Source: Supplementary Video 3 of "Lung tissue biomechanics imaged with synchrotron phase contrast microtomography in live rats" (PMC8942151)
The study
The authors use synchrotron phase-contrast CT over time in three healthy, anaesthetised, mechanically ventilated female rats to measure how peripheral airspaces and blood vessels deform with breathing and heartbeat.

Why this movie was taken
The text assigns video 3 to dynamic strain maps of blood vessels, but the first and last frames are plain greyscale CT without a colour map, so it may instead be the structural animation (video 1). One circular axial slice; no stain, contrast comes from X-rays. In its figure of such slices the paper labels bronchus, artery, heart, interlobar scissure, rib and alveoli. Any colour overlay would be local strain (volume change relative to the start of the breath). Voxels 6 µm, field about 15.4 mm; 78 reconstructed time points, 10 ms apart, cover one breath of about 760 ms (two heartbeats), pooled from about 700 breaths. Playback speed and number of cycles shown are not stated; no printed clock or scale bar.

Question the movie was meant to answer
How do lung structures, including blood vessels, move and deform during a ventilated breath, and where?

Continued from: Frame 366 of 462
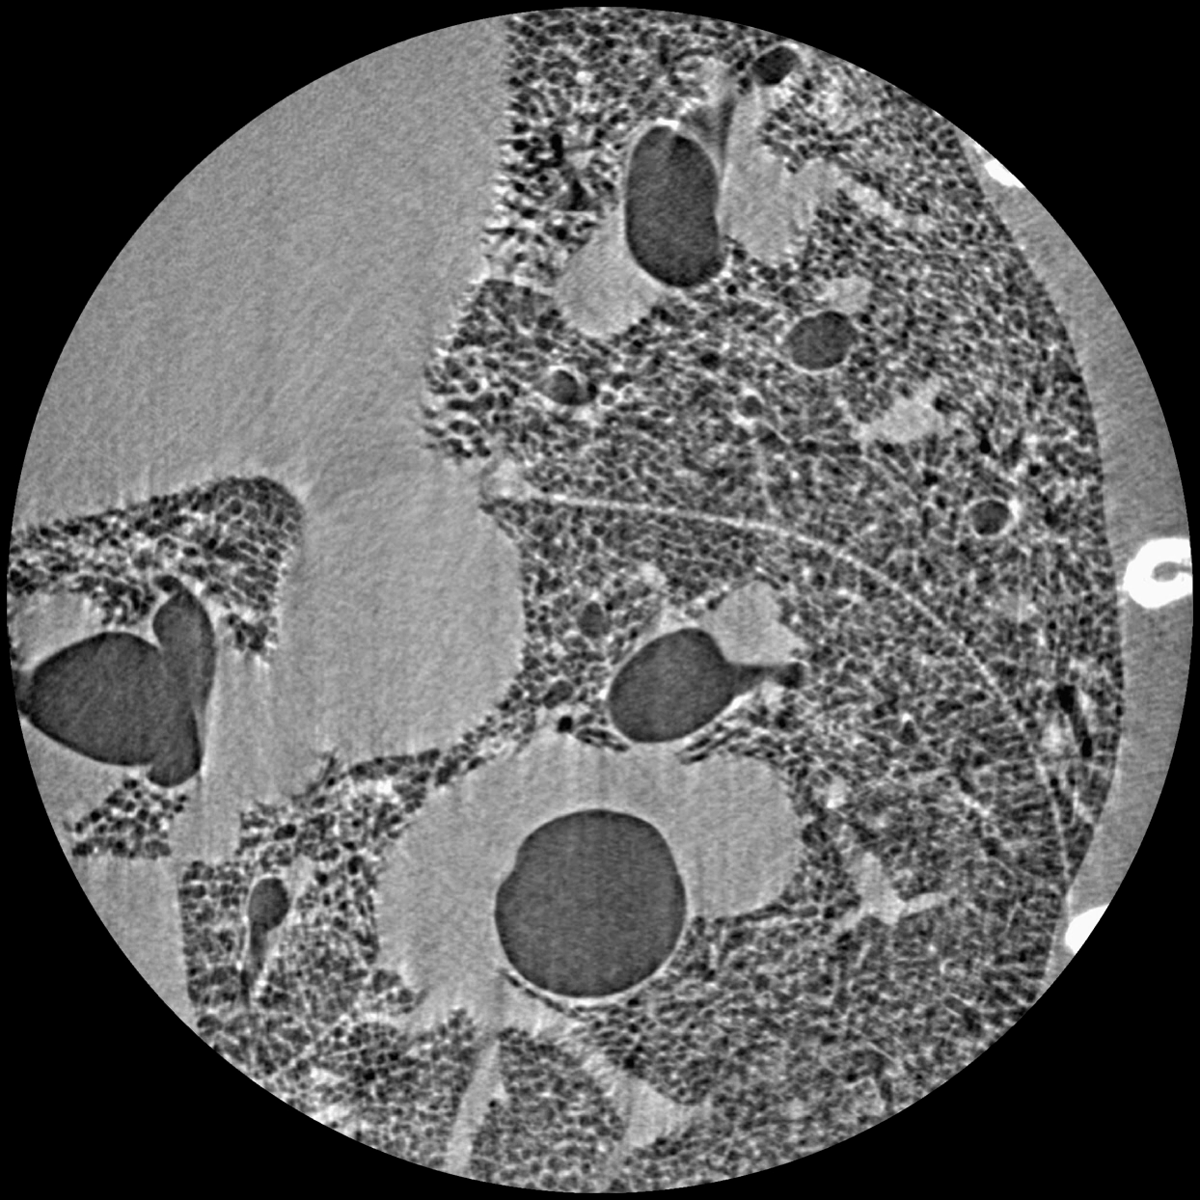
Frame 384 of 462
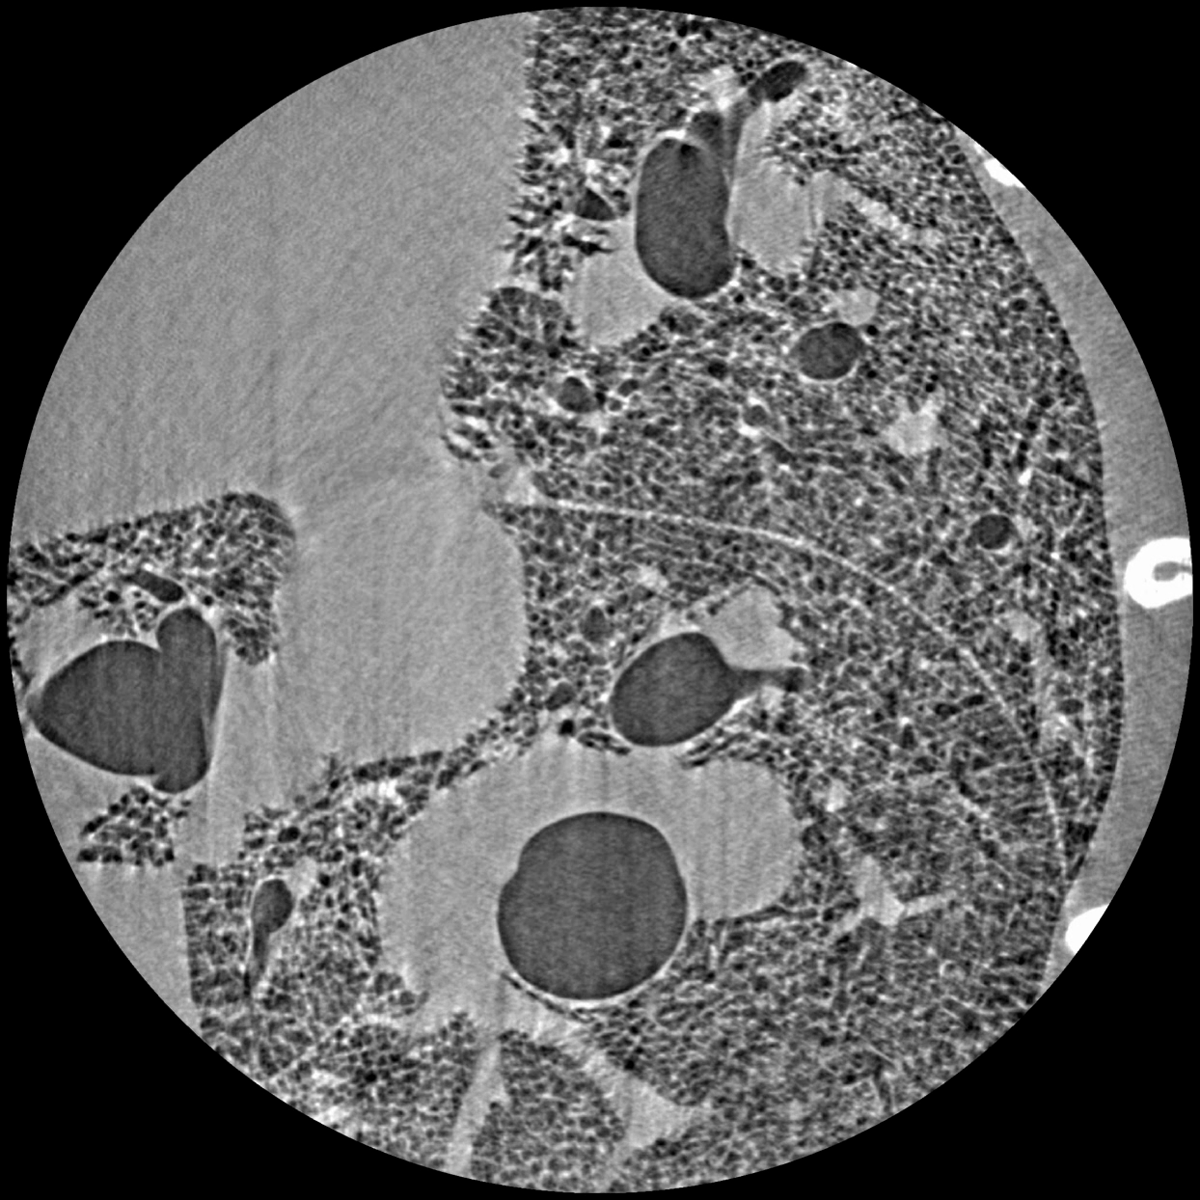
The heart goes on filling and pressing outward, but it is probably slowing. The upper-lobe border retreats about 0.25-0.3 mm, mostly in two steps (about 20 ms if the movie covers one breath), then hardly moves. Lung on the heart's other face yields about 0.2 mm.

The upper lobe is again carried along: its main bronchus shifts about 0.2 mm, nearly as far as the border, and the airway near the ribs a little less. The main bronchus starts rejoining its side airway and an upper-lobe vessel shortens, probably because the first beat's branch points are recrossing the plane. The lower-lobe bronchus barely moves and keeps its neck open. The lengthwise airway near the ribs, on the upper-lobe side of the fissure, leaves almost as soon as it entered.

The rib section facing the fissure and the chest-wall border lie within about 0.03 mm of their frame-1 positions, so the lung is probably close to end-expiration. The lower lobe, however, still resembles its frame-36 level rather than its starting one. A deflated lung can therefore still be displaced along the body axis by where the heart is in its cycle.

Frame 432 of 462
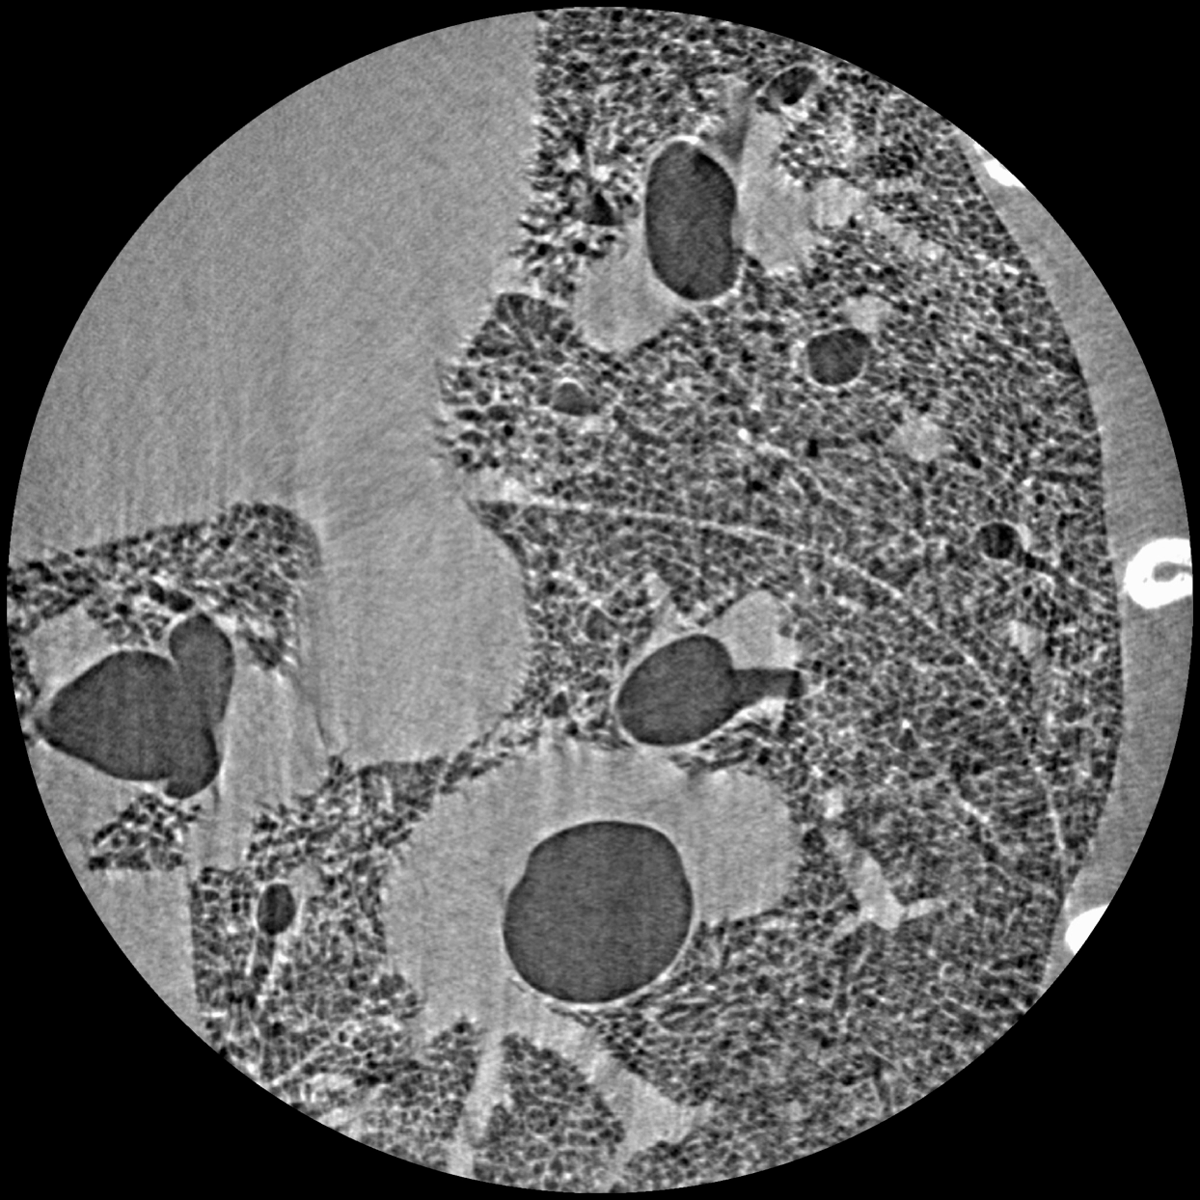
The heart has probably paused near full volume, then begun another atrial contraction. Its borders and both lobes only creep through frame 424 (about 65 ms if the movie covers one breath), as expected in a filled, resting heart. The images do change slightly at each step, so this is true quiet rather than a repeated picture. The ribs also stay at their starting positions, which fits an end-expiratory lung with little ventilator-driven motion.

By frame 432, two steps later, the rounded body has narrowed by roughly 0.2–0.3 mm as lung on its far side moves in, and lung on the heart's other face yields 0.1–0.15 mm. The upper part of the upper-lobe border gives way only slightly, while its lower part, near the fissure, starts moving back toward the heart. The same pause and narrowing occurred about 225 frames earlier, near the expected heartbeat interval, strengthening the atrium guess.

The lower-lobe bronchus and, less, the largest bronchus shift by 0.05–0.1 mm, so this movement is partly mediastinal. Sliding restarts too: the upper-lobe bronchus loses its side airway while the lower-lobe bronchus opens further into its daughter. These opposite changes argue against general airway widening or narrowing.

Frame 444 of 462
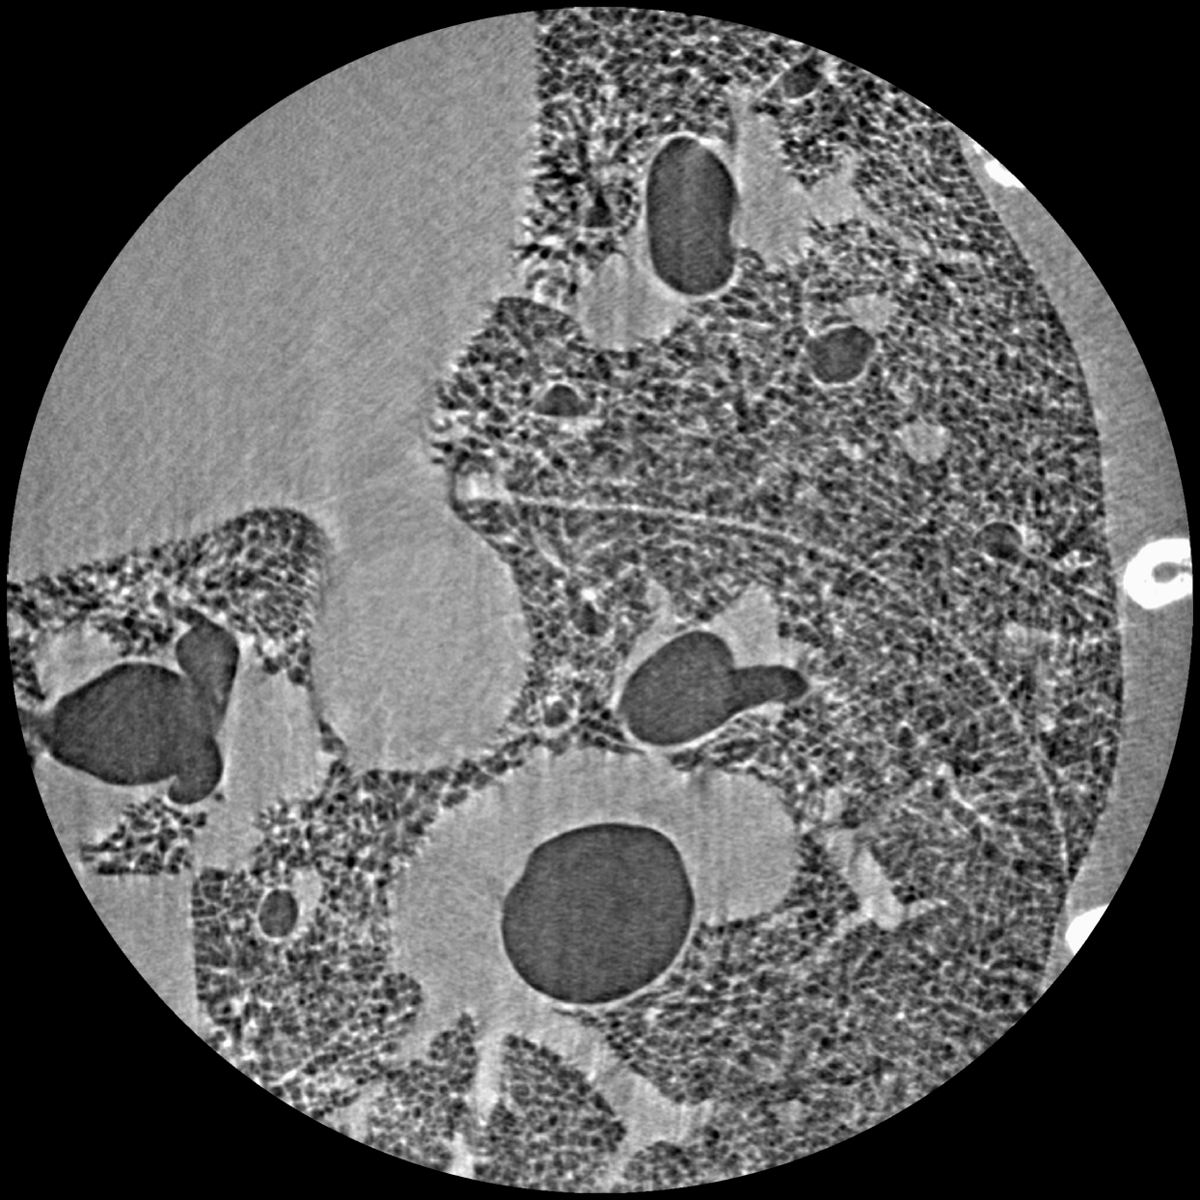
The probable atrial contraction continues, and the lung slides along the body axis with it. The rounded body narrows by about another 0.3 mm in two steps (together about 20 ms if the movie covers one breath), and lung on the heart's other face yields 0.15–0.2 mm. The upper-lobe border near the fissure creeps about 0.1 mm back toward the heart, carrying its small airway with it.

Meanwhile the airway near the ribs loses its limb toward the pleura, and an airway beyond the largest bronchus loses its own after the limb briefly showed as open. A small round airway also appears beside the lower-lobe bronchus. These widely separated changes fit branch points crossing the plane better than local airway closure or opening.

The heart is the likelier driver. The slide is strongest in the upper lobe and medial lung and weaker in the lower lobe, and a similar slide accompanied the same narrowing one heartbeat earlier. The ribs and chest-wall border do not move as they did during inflation.

The lower-lobe daughter stays broadly joined, as before the neck pinched near frame 36, so the lobe is probably nearing its starting position.

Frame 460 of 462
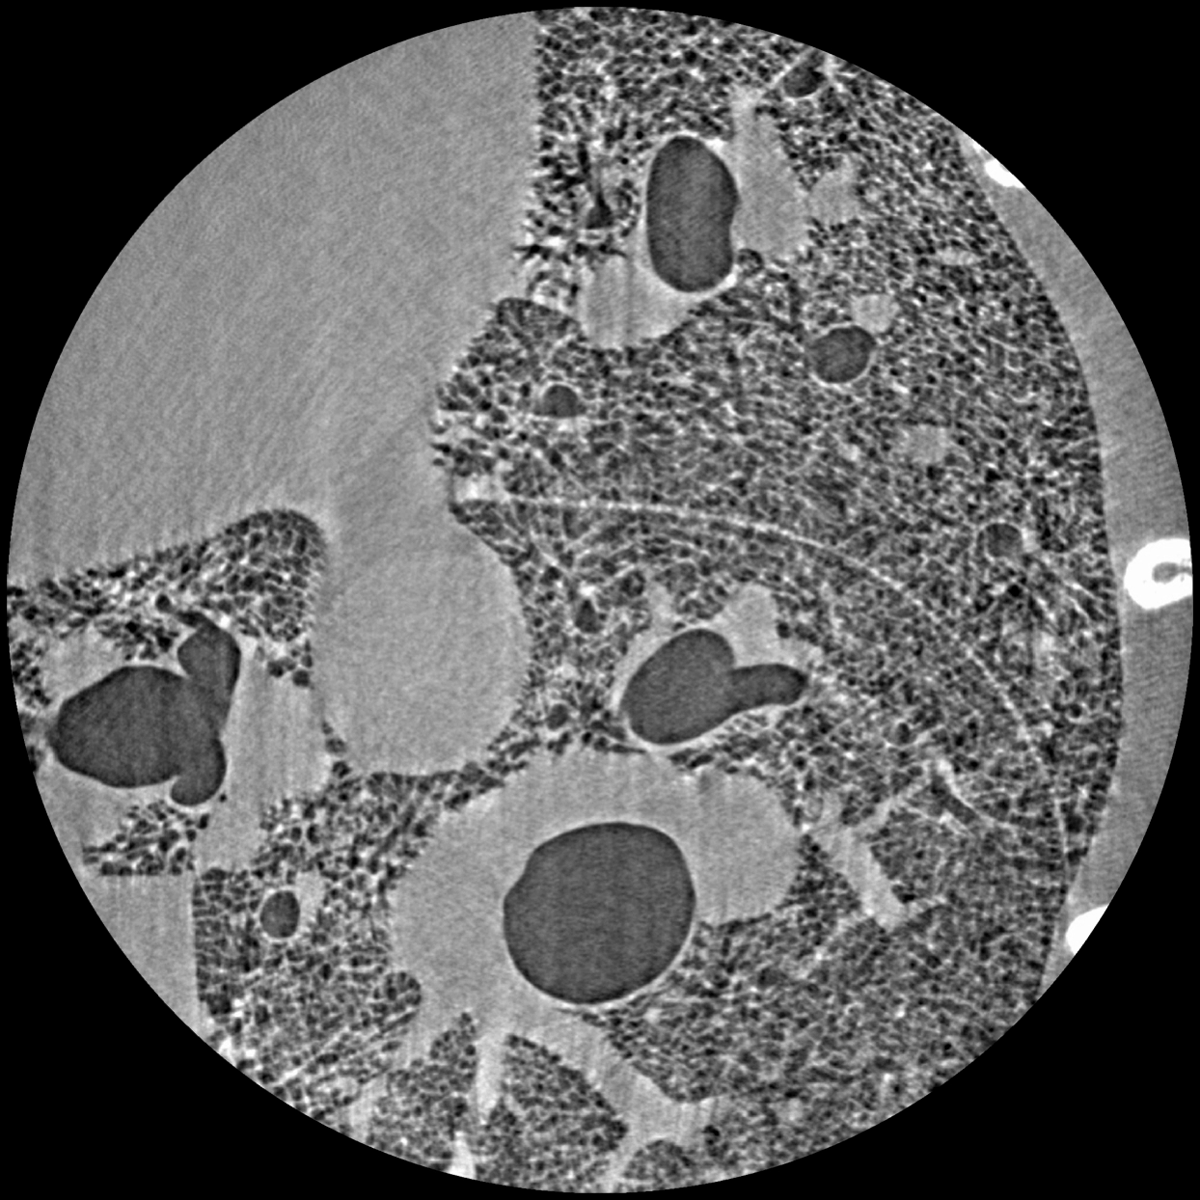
The heart's outline now nearly settles while the lung finishes its slide along the body axis. The upper-lobe border and the rounded body hold their outlines, and lung on the heart's other face yields less than 0.1 mm, so the probable atrial push is ending. Yet in two steps (about 20 ms if the movie covers one breath) an oblique branch joins the lower-lobe vessel near the ribs, an upper-lobe vessel broadens and fades, and the alveolar pattern changes across both lobes. These are probably new levels of the tree crossing the plane, rather than vessels distending.

The slide is already slowing in the upper lobe by the last step, and one beat earlier lung motion died away at the same interval after the rounded body began to narrow. A delayed axial pull from the heart is therefore the simplest cause. The lower lobe slides more than it did then, so a small breathing contribution remains possible, but the ribs and chest-wall border have not begun to move as in inflation.

Across the movie, heartbeat dominates the fast motion beside the heart and in the upper lobe. Breathing probably drives the single slow excursion of the chest wall, and most of the lower lobe's departure and return. Local stretch of vessels or airways cannot be read from this slice alone.

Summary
Two rhythms move this lung: a beating heart that trades space with it twice, and one ventilated breath that moves the chest wall and slides the lung along the body axis. Frame 460 closely matches frame 1, supporting one closed breath of about 760 ms.

The heart probably contracts from about frame 12 to 90 (20–150 ms), fills mainly by 126–156, pauses, then shows a quick late push from 198 to 222. The pattern repeats: contraction about 234–312, filling 342–384, pause, and a late push from 426. The upper lobe's heart-facing edge follows, shifting about 1 mm by frame 78.

The breath shows in the chest wall. The rib section facing the fissure creeps about 0.18 mm between frames 24 and 216, and the lung's outer border moves about 0.15 mm outward. Both hold, then go back mainly between frames 252 and 320. A rib beside the upper lobe leaves the plane by about 144 and returns by 288. This fits inflation, a plateau, then deflation, though airway pressure is not shown. The study's companion airspace strain movie of the same slice agrees, rising to a plateau near frames 170–255 and then falling.

The lower lobe follows mainly this slower course. Its bronchial junction leaves the plane by frame 48, stays away through the second contraction at 264, returns by 354 and is fully restored by 460.

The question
The movie answers partly. Frames 1, 78, 264 and 460 show where structures move: upper-lobe tissue beside the heart moves most in-plane, the central airways about 0.2–0.35 mm, and the chest-wall border least. Frames 36–48 and 354–460 show the lower-lobe bronchus leaving and re-entering the plane, revealing axial sliding. Frames 138–156 suggest local compression or shear of the upper lobe. The largest bronchus is about 8% larger in section at frames 144–246 than at 336, which suits inflation but may also reflect its changed level.

Deformation of vessels is not answered here. They join, split and fade as different levels cross the slice, so distension cannot be separated from transport. This movie carries no strain overlay; the companion movies hold the airspace and vascular strain maps, so this one is the structural animation. Measuring strain requires tracking the same tissue in three dimensions.

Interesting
The heart seems to fill in two stages, with a pause before a final push as the rounded body narrows (frames 198–222 and 426–444). This could be atrial contraction. I am moderately sure of the sequence, which repeats after about 228 frames, less sure of the chamber's identity; three-dimensional segmentation with an ECG would test it.

The upper lobe follows the heartbeat more than its neighbour across the fissure (frames 138 and 366). During the push at frames 198–222 the lower lobe's alveolar pattern hardly changes while the upper lobe's does. The fissure may let lobes slip, limiting transmission of cardiac force, but simple distance from the heart could do the same. Tracking displacement on both pleural faces, with and without adhesion, would test it.

The heart repeats about every 380 ms, roughly 160 beats per minute if the movie covers one breath. That is slow for a rat: telemetered Wistar rats ran at about 195–390 beats per minute under three anaesthetic regimens, depending on drug (PMC4301083). Anaesthesia or cooling could explain it. I am fairly sure of the interval, unsure of the cause; ECG and temperature records at varied anaesthetic depths would test it.

